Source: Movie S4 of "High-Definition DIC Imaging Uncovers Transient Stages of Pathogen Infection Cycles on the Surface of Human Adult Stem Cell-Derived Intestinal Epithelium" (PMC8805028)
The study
The authors grow confluent, polarized layers of non-transformed human intestinal epithelial cells, derived from adult stem cells of the jejunum (enteroids) and differentiated toward enterocytes, on coated, optically clear alumina membranes in a custom apical imaging chamber. They film gut microbes at the upper (apical) cell surface by live differential interference contrast (DIC) microscopy.

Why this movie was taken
It belongs to the longer-term imaging of layers infected with Salmonella enterica serovar Typhimurium; the strain is not stated for this movie, but the wild type in the study is SL1344. Single greyscale DIC panel, no fluorescence shown, seen from above through a 60x water-dipping objective at 37°C. In such images the paper identifies cell-cell junctions as demarcated lines and the fine punctate surface texture as microvilli. Yellow arrowheads mark the bacteria of interest. The clock gives minutes:seconds from the start of the movie, 00:00 to 31:45; 128 frames, 15 s apart. Scale bar 10 µm.

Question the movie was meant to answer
What do individual Salmonella do at the apical surface over time, and does the epithelium respond, and if so how?

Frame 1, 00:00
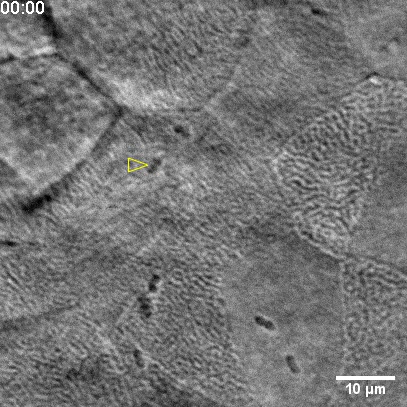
Enterocytes form a closed sheet here, sealed to one another by junctions that appear as polygonal outlines, with their apical membranes facing the bacteria. Actin-cored microvilli normally cover that surface as an absorptive brush border. The texture varies from cell to cell: one has a coarse, labyrinth-like pattern, most are finely stippled, and one is almost smooth. This probably reflects differences in microvillar length, packing or maturity, though a cell surface lying outside the thin focal plane would also look smooth. The cell bounded by the heavy dark borders probably bulges above its neighbours.

About half a dozen or more Salmonella, rods roughly 2–4 µm long, lie singly or end to end on several cells, two of them on the smooth one. The arrowed bacterium sits on a finely textured surface close to the bulging cell. In other work, Salmonella docks and injects type III secretion effectors (SopE, SopE2, SopB) that activate Rho-family GTPases, driving actin-rich ruffles that engulf it. The movie can test whether these individuals stay, move, divide or enter, and whether the host membrane answers.

For now the layer looks intact, and I see no clear ruffle around any bacterium. A single frame cannot separate firm attachment from a passing contact.

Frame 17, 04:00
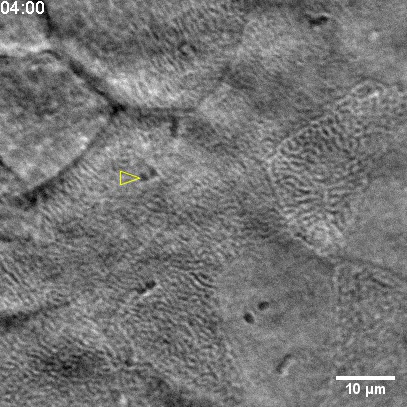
Salmonella are growing and dividing on the apical surface while the enterocytes beneath show no clear response. On the smooth cell, one rod already looked pinched at its middle at the start. By about 03:00 it has become two short cells, which have swung out of line but stay about a body length apart. The pinch was therefore probably a late division septum, and the daughters remain close to the host membrane. The arrowed bacterium also looks more clearly two-lobed by 04:00, so it may be close to dividing, though the microvillar texture makes this uncertain.

Most of the other bacteria stay but pivot. The one beside the bulging cell's junction swings round between 01:15 and 02:45 and ends almost perpendicular to the cell border, which would fit tethering at one pole. One member of the end-to-end pair is gone by 00:15, so it was loosely held at most. I see no ruffle, and the small shifts of the cell outlines look like drift or slow sheet movement.

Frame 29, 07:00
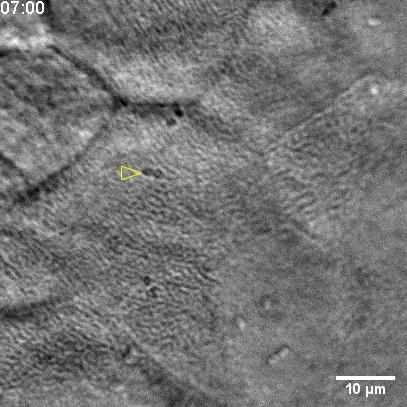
Salmonella keep multiplying on the apical surface while the enterocytes still show no visible answer. The bacterium beside the bulging cell's junction resolves from a single rod into two short bodies between about 05:30 and 07:00, now lying close against the border. The rod on the coarser-textured cell first swings round, then by 06:30–07:00 appears as two small, separate bodies. Both look like divisions, although end-on tilting or focus could exaggerate the gap. The arrowed bacterium stays two-lobed and turns through several tens of degrees almost on the spot. Such turning without travel suggests it is held locally, perhaps at one pole or among microvillar tips, with flagella or fluid movement supplying the push.

No ruffle rises around any of them. The pair on the smooth cell fades to faint rings, but neighbouring microvilli and junctions blur at the same time, so a focal shift or sinking sheet explains this better than uptake or microvillar loss.

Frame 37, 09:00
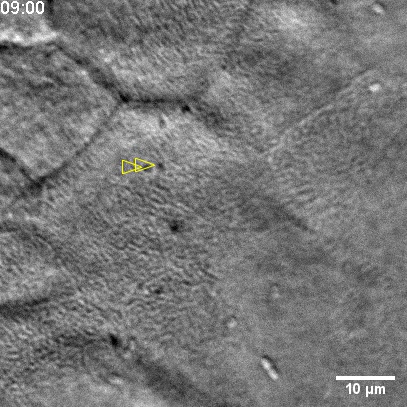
The arrowed Salmonella has probably completed division on the enterocyte's apical surface. Its two lobes stay end to end until about 07:45, and from 08:00 the authors mark two bacteria. The second arrowhead hides the gap, so I can clearly see only one small body and rely on their marking for its sister.

The earlier division beside the junction is now firmer: one daughter stays at the border while the other moves away from about 08:15, leaving them roughly 4 µm apart by 09:00. Sisters thus separate soon after septation, with one holding its site, probably by stronger local adhesion. On the smooth cell, a single rod swings through a large angle between 08:00 and 08:45 with little travel, so it remains mobile, perhaps held at one pole.

New dark bodies appear around 08:45–09:00, including one on the arrowed cell, suggesting arrivals from the medium. The enterocytes still raise no visible ruffle, and their junctions remain continuous.

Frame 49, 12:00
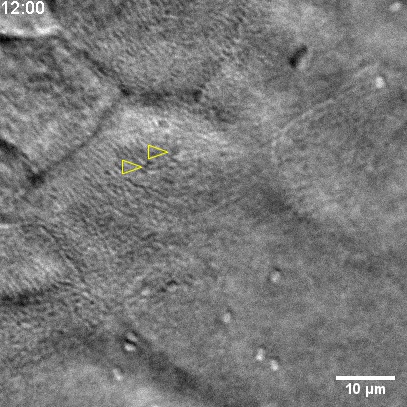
Salmonella keep dividing on the apical membrane, and the sisters move apart once free of each other. The two arrowed bacteria support the earlier inference of division: both small bodies are distinguishable by about 10:00, and their marked spacing grows from roughly 2 to 5 µm. One sister stays put while the other creeps away. This slow separation over minutes suggests weak surface attachment, with growth, flagella or fluid flow pushing, rather than free swimming. The pair beside the bulging cell also widens, to about 7 µm. One of its members looks like a small ring, probably from tilt or focus; this alone does not show uptake.

On the smooth cell, the single rod appears pinched by 11:00 and is two short bodies by 12:00, consistent with another completed division.

The dark body on the arrowed cell at 09:00 is gone by 09:30, so that arrival was a brief visit. Microvillar texture and junctions persist without a visible ruffle.

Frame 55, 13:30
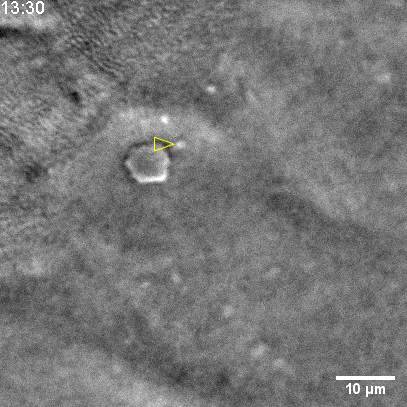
The enterocyte now answers one Salmonella with a sudden, local membrane ruffle. The left-hand arrowed sister, which had stayed almost in place since division, gains a small bright crescent about 2 µm wide by 12:45. By 13:00 a raised patch roughly 6 µm across covers that spot, and by 13:30 it is a sharply rimmed, polygonal mound about 7 µm wide. Most of the sideways spread takes about 15 s. At 13:30 the rim is crisp while junctions and microvilli blur together, so focus has probably moved up, and the ruffle stands above the brush border; this is not microvillar loss.

The likely cause is type III effectors switching on Cdc42 and Rac, with Arp2/3-driven actin pushing out the membrane. The bacterium is no longer distinguishable, so engulfment is plausible but not shown. Its sister lies just beyond the rim with no ruffle of its own, and none appears around other bacteria, so attachment alone does not trigger the response.

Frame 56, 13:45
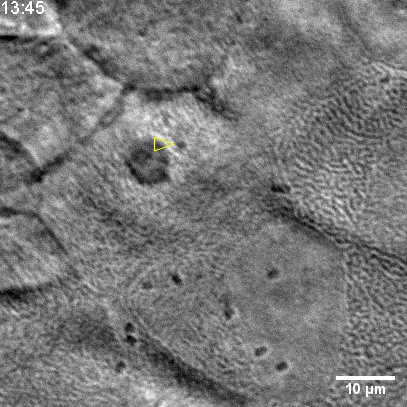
The enterocyte's ruffle persists but has stopped spreading sideways, at least for these 15 s. Its outline still measures about 7 µm and sits in the same place, on one cell and clear of the junctions. Outward actin assembly may now be balanced by membrane tension or by limited local effector, though upward growth or folding could continue unseen.

With the brush border back in focus, the ruffle reads as a dark, uneven patch rather than a bright-rimmed mound; that reversal is optical, not collapse. Microvilli and continuous junctions reappear right around it, supporting the earlier view that their blurring was a focus change and that the response is confined to one patch of apical membrane.

Darker lobes within the patch could be membrane folds or the bacterium, so uptake remains unproven. The arrowed sister stays within about 2 µm of the rim without a ruffle of its own, and the Salmonella on the smooth cell also hold position without provoking one.

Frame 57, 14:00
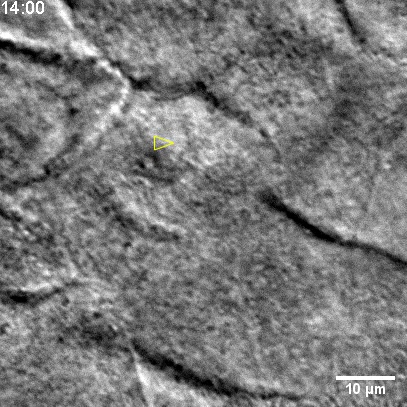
The enterocyte's ruffle has most likely not collapsed in these 15 s; the view now probably cuts just below the brush border. Microvilli, the ruffle's dark outline and every Salmonella across several cells disappear together, while cell borders sharpen into continuous lines. That is too synchronous for retraction, detachment or mass uptake, so this frame cannot say whether the arrowed sister is still in place.

The deeper view does help locate the response. Only a faint, uneven patch with a few small dark and bright spots remains beneath the ruffle, so most of the remodelled membrane lies at or above the apical surface, as expected for an outward, actin-driven protrusion. The spots could be the ruffle's blurred shadow, ordinary organelles, or vesicles closing beneath it. None is recognisably a bacterium, so entry stays unproven. The infected cell keeps its borders with its neighbours and shows no obvious rounding or extrusion.

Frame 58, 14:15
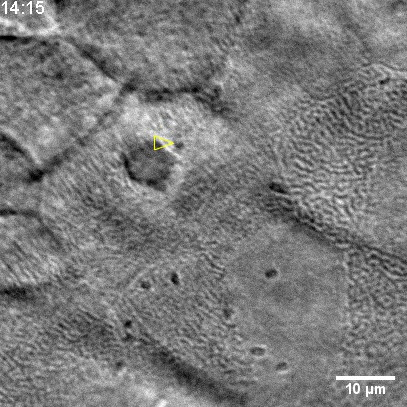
The enterocyte's ruffle is still standing. With the apical surface back in focus, it appears as a well-defined, rounded patch with a dark rim, in the same place on the same cell. The microvilli and the Salmonella on neighbouring cells return with it, which supports reading their disappearance at 14:00 as a focus change.

The patch now measures roughly 8–9 µm across, against about 7 µm at 13:45. Actin assembly may therefore still be pushing the membrane outward, far more slowly than in the first burst, though a different focal level could shift the apparent edge by as much. Its interior looks smoother than the surrounding brush border, as if microvilli there have been absorbed into or hidden by the raised membrane.

The arrowed sister has held its position and now lies within about 1 µm of the rim, still without a separate ruffle. Further spreading could sweep it in; in other epithelial models, ruffles capture nearby Salmonella. No bacterium is distinguishable inside the patch, so uptake of the first sister remains unproven.

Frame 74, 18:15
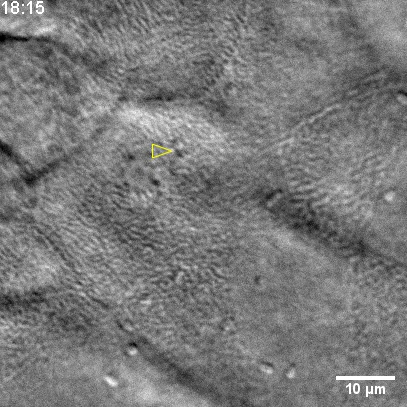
The enterocyte's ruffle has subsided, but its membrane has not come to rest. The broad raised patch of 14:15 is reduced to faint mottling by 15:00, while microvilli and Salmonella around it remain in focus, so this is real retraction. The prominent ruffle thus lasted roughly two minutes, and 14:15 was probably near its peak rather than the start of further spread. In other work, the effector SptP switches Rac and Cdc42 back off and damps ruffling within an hour of uptake (PMC2724103); loss of activating effectors and membrane tension could also explain this quicker collapse.

The site keeps changing from one 15 s frame to the next: a faint ring about 5–6 µm wide at 17:00, dark patches at its edge at 17:30, small spots by 18:15. Undisturbed brush border on the same cell keeps nearly the same pattern over those intervals, so focus drift alone does not explain it. Weak renewed ruffling, folds being rearranged or closing vesicles would fit; uptake remains unproven.

The arrowed sister was not swept in. A second small body joins it to within about 2–3 µm by 15:15. This is probably the daughter that had left the bulging cell's junction, since it can be followed near the ruffle beforehand, about 5 µm from the arrowed sister. Other Salmonella fade or brighten as focus shifts later, so their loss from view does not establish departure or entry.

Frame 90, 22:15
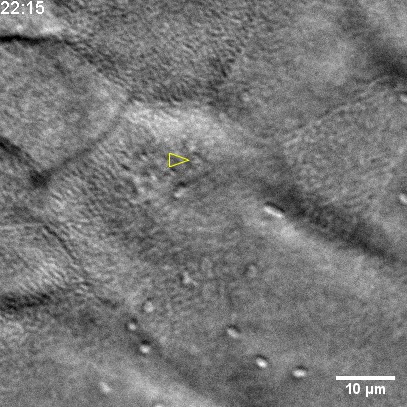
The enterocyte is still remodelling its apical surface where the ruffle collapsed, about eight minutes after the ruffle's peak. Small dark and bright spots come and go across the patch from 19:00 to 22:15, so that its pattern changes markedly every 15 s, whereas the brush border elsewhere on the same cell barely changes. The damage is therefore not a fixed scar: low-level actin and membrane activity probably continues there. The spots may be shifting folds, disordered microvilli or macropinosomes, fluid-filled vesicles that form when ruffles fold back. None shows that Salmonella is inside.

The arrowed sister remains near the site without raising a ruffle of its own. Its marked position shifts about 3 µm while the membrane beneath drifts only about 1.2 µm, so it probably creeps some 2 µm over the surface. A rod is visible beside the patch by 22:15; it could be an arrival or a bacterium brought into focus, so I would not call it the lost sister re-emerging.

Elsewhere, Salmonella stay mobile but local: the rod by the dark border turns gradually through roughly 40–45° from 19:15 onward, and two on the smooth cell separate from about 4 to 6–7 µm. Neither area ruffles, and the junctions remain continuous.

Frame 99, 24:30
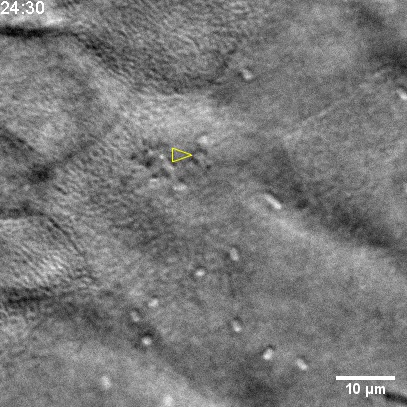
The enterocyte raises no clear second ruffle, although the surface beside the arrowed sister looks busier. Spots stand out there from about 23:15, and by 24:30 they cover roughly 3–4 µm. At least part of this is probably bacterial: a second small body lies about 3 µm from the arrowed sister at 23:15 and 24:30, in the place where its earlier companion sat. A small actin response around the two cannot be excluded, but no raised, rimmed mound forms. Microvilli and a nearby junction soften by 24:30, so focus may exaggerate the contrast.

The older ruffle site beside it remains pitted and still rearranges between frames, though the changes are becoming smaller, which suggests that the membrane is slowly quietening. Uptake remains unproven.

Other Salmonella still provoke nothing visible. Two on the same broad surface creep toward each other, from about 11 to 7 µm apart; opposing movement cannot be explained by sheet drift or uniform flow alone, so flagella or surface tethering may contribute. A dark rod seen only at 24:00 was a brief visitor.

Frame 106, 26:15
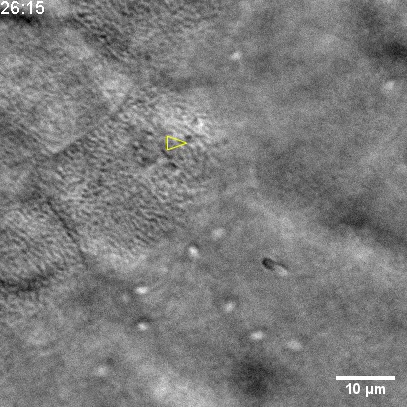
The enterocyte has still built no second ruffle at the arrowed sister. The dark and bright spots there neither spread nor rise into a rimmed mound, and by 26:15 a few remain among coarse stippling. At the older ruffle site dark pits persist, but they now hold their pattern much better from frame to frame, nearly as well as the undisturbed brush border, and stippling runs closer around them. Local remodelling is therefore dying down while repair stays partial. I cannot distinguish an internalised bacterium.

The infected cell's surface sharpens from about 25:00 while most neighbours blur. Its apex may be starting to rise, but the focal plane is also drifting, and earlier drift left this cell crisp too, so I would not yet call it a shape change.

The other Salmonella mostly ride along with the sheet, which shifts by 2–3 µm as a whole. The two approaching each other narrow their gap further, from roughly 6.5 to 5.5 µm, so this slow creep is their own movement and not drift. Dark rods seen only at 25:30 and 26:15, on separate surfaces, are probably swimmers making brief contact. The rod near the dark border fades as its surroundings lose focus, so departure or entry cannot be inferred. Visible junctions remain continuous.

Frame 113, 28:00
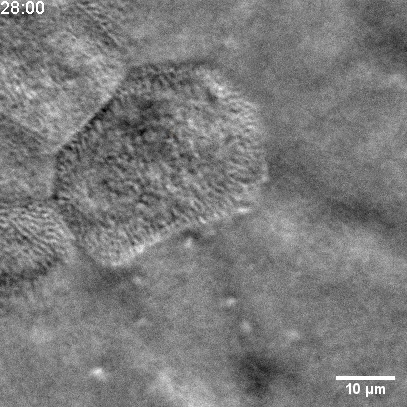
The whole infected enterocyte is now changing shape, not just its ruffle site: its apical surface is stretching and probably rising into a dome. Two areas of its brush border near opposite margins, about 18 µm apart, had moved together until about 26:00; by 28:00 they have separated by a further 3–4 µm, while the adjoining cells shift far less. Its far margin is barely visible until 27:00. By 27:30 its outline is a crisp polygon, with stippling and a sharp rim nearly all the way round, while adjoining cells blur and their Salmonella dim. Stretch and selective focus together point to swelling of the apex, with constriction unlikely. This could be the start of extrusion: in other work, infected enterocytes die and are expelled after inflammasome activation (PMC12239579). Expulsion itself is not shown, and the cell still abuts its neighbours.

Just beforehand, two dark bodies about 4 µm apart, the arrowed one and its companion, become more distinct on this cell. The arrowed body is lost by 27:30, its companion by about 28:00, as granular contents begin to replace the surface stippling. They may simply be carried up out of the focal plane on the rising apex; uptake is not shown. Rods appearing briefly at 27:00 and 27:45 are probably swimmers.

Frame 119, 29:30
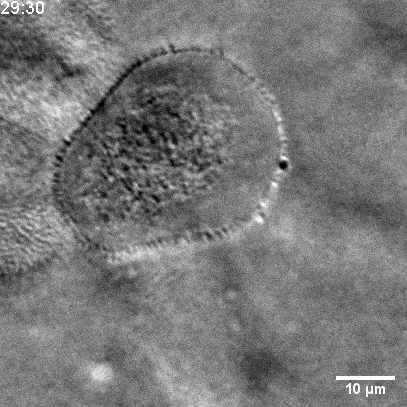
The infected enterocyte is ballooning upward and outward, which firms up the dome I inferred at 28:00 and now shows swelling in cross-section, from about 36 to 39 µm across. Its angular outline rounds progressively from 28:15 to 29:00, and the far margin moves out about 2 µm by 29:00 and roughly another 1.5 µm by 29:30, so the swelling has not yet slowed. Neighbours stay comparably blurred, so refocusing alone cannot explain this. Microvilli now stand in profile around the rim, so the view probably slices through the dome's flank. Inside, a smooth margin surrounds a coarse, granular centre, perhaps organelle-rich cytoplasm with a clearer, fluid-rich periphery.

Squeezing by neighbours during extrusion could push the apex up; water entry through a failing membrane, as in gasdermin-dependent pyroptosis, where swelling can precede lysis (PMC5682879), could also swell it. The cell has neither left the sheet nor visibly burst.

A thin rod touches the bulging rim from about 28:15 to 29:00, and a round dark body sits there at 29:15–29:30. It could be the same Salmonella tipped end-on. Rods over a neighbouring cell at 29:00–29:15 are gone by 29:30, so they were probably swimmers.

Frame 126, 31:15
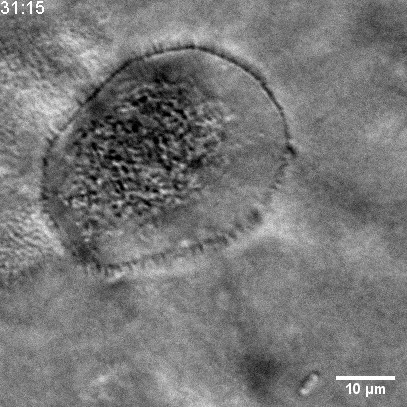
The infected enterocyte keeps swelling, but slowly: its outline widens from about 39 to 42 µm, mostly toward the near side and the textured neighbours, while the far margin gains only about 1 µm, most of it by 30:00. The opposite edges do not shift together, so this is not sheet drift, although slicing lower through the dome could contribute. Parts of the rim change from closely beaded to a thin line with sparse projections, perhaps because stretching membrane spreads or absorbs the microvilli.

The granular centre sharpens but keeps much of its pattern from 30:30 onward, so the contents stay packed rather than spilling out. With the outline still closed, I see no rupture; water entry and extrusion both remain possible.

The round body stays at the rim until about 30:00, then shrinks to a small point by 31:15; tilt, focus or departure could explain this. Salmonella briefly appear sharp above blurred neighbours, fitting swimmers in the fluid and a dome that projects into it.

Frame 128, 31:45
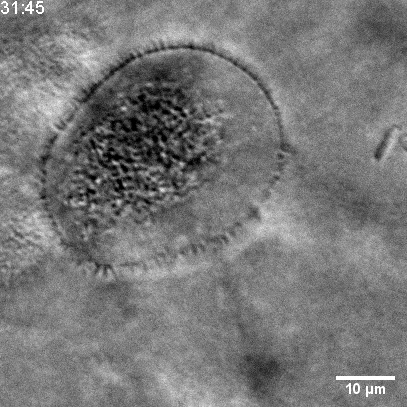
The infected enterocyte has stopped widening, at least over these last 30 seconds, and remains a closed, swollen dome when the movie ends. Its outline even narrows slightly, from about 42 to 41 µm, mainly because the far margin pulls in by roughly 1 µm between 31:30 and 31:45. A slightly different slice through the dome could do that, so I would not call it shrinkage. Microvilli again fringe more of the rim, which weakens my 31:15 idea that stretching had absorbed them.

The granular contents hold their pattern and nothing spills out, so neither lysis nor expulsion is reached. Water entry and an extrusion force both remain possible. That the swelling cell is the one that ruffled suggests a link with infection, but the movie cannot prove cause.

A Salmonella over a neighbour shifts about 4 µm by 31:30 and is gone by 31:45, when a longer rod appears elsewhere; both are probably swimming above the sheet.

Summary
Differentiated enterocytes form a junction-sealed sheet whose brush border meets Salmonella directly. From 00:00 to 12:00 the bacteria lived on that surface: they pivoted on the spot, and several appeared to divide within minutes, the sisters creeping a few micrometres apart, while the enterocytes showed no visible answer. Between 12:45 and 13:30 one enterocyte raised a ruffle at a marked sister, reaching about 7 µm wide by 13:30 and about 8 µm by 14:15. Known biology suggests that injected effectors switched on Rho GTPases and actin assembly. The ruffle subsided by about 15:00, but the membrane there kept rearranging every 15 s for at least seven minutes and quietened only by about 25:00–26:00, still pitted. The other marked sister stayed beside it without a clear ruffle of its own, probably joined by a bacterium that had divided at a nearby junction. From about 26:15 the same enterocyte's apical surface stretched; it domed by 27:30 and swelled from about 36 µm across at 28:00 to 42 µm by 31:15. At 31:45 it was still a closed, microvillus-fringed dome with granular contents. Extrusion, water entry through a failing membrane, or both could explain this; neither expulsion nor rupture was seen.

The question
The movie answers partly. For the bacteria, it shows that individuals persist, turn, drift apart and probably divide at the apical surface (00:00–12:00), while others visit briefly. For the host, it clearly shows a local response: a ruffle at one bacterium (12:45–14:45) that collapses by 15:00 and leaves an active patch, while the other bacteria in view provoke no clear ruffle. Quiet entry elsewhere is not excluded: in mouse gut, Salmonella can enter enterocytes through SipA without large ruffles (PMC7224572). It also clearly shows late, whole-cell swelling of the enterocyte that ruffled (26:15–31:15). It does not show whether the ruffle engulfed its bacterium, because none is recognisable inside, nor whether infection caused the swelling, since this is one cell without an uninfected control.

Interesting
First, two presumed sisters a few micrometres apart on one enterocyte had different outcomes: one raised a ruffle, its sibling did not. Unequal type III secretion expression or docking could explain this. The difference is clear; the cause is a guess. A secretion reporter, with lineage tracking over many pairs, would test it.

Second, the ruffle site stayed restless after collapse. Its pattern changed strongly from frame to frame, while brush border on the same cell hardly changed. This may mean weak continuing actin activity, microvillar rebuilding, or macropinosomes forming beneath the membrane. I am confident of the local activity, less so of its nature. Labelled actin and villin, a fluid-phase dye and fluorescent Salmonella in z-stacks would separate these.

Third, the ruffled cell began to stretch about 12 minutes after the ruffle's peak, then ballooned, keeping its microvilli and a granular core within a clearer margin. This could be early extrusion or pyroptotic swelling; in human enteroids, Salmonella entry is typically followed by prompt cell death and extrusion (PMC12239579). The swelling is firm; its mechanism and link to infection are uncertain. Propidium iodide uptake, caspase-4 or gasdermin D knockouts, myosin inhibition, and effector-mutant or uninfected controls would help.

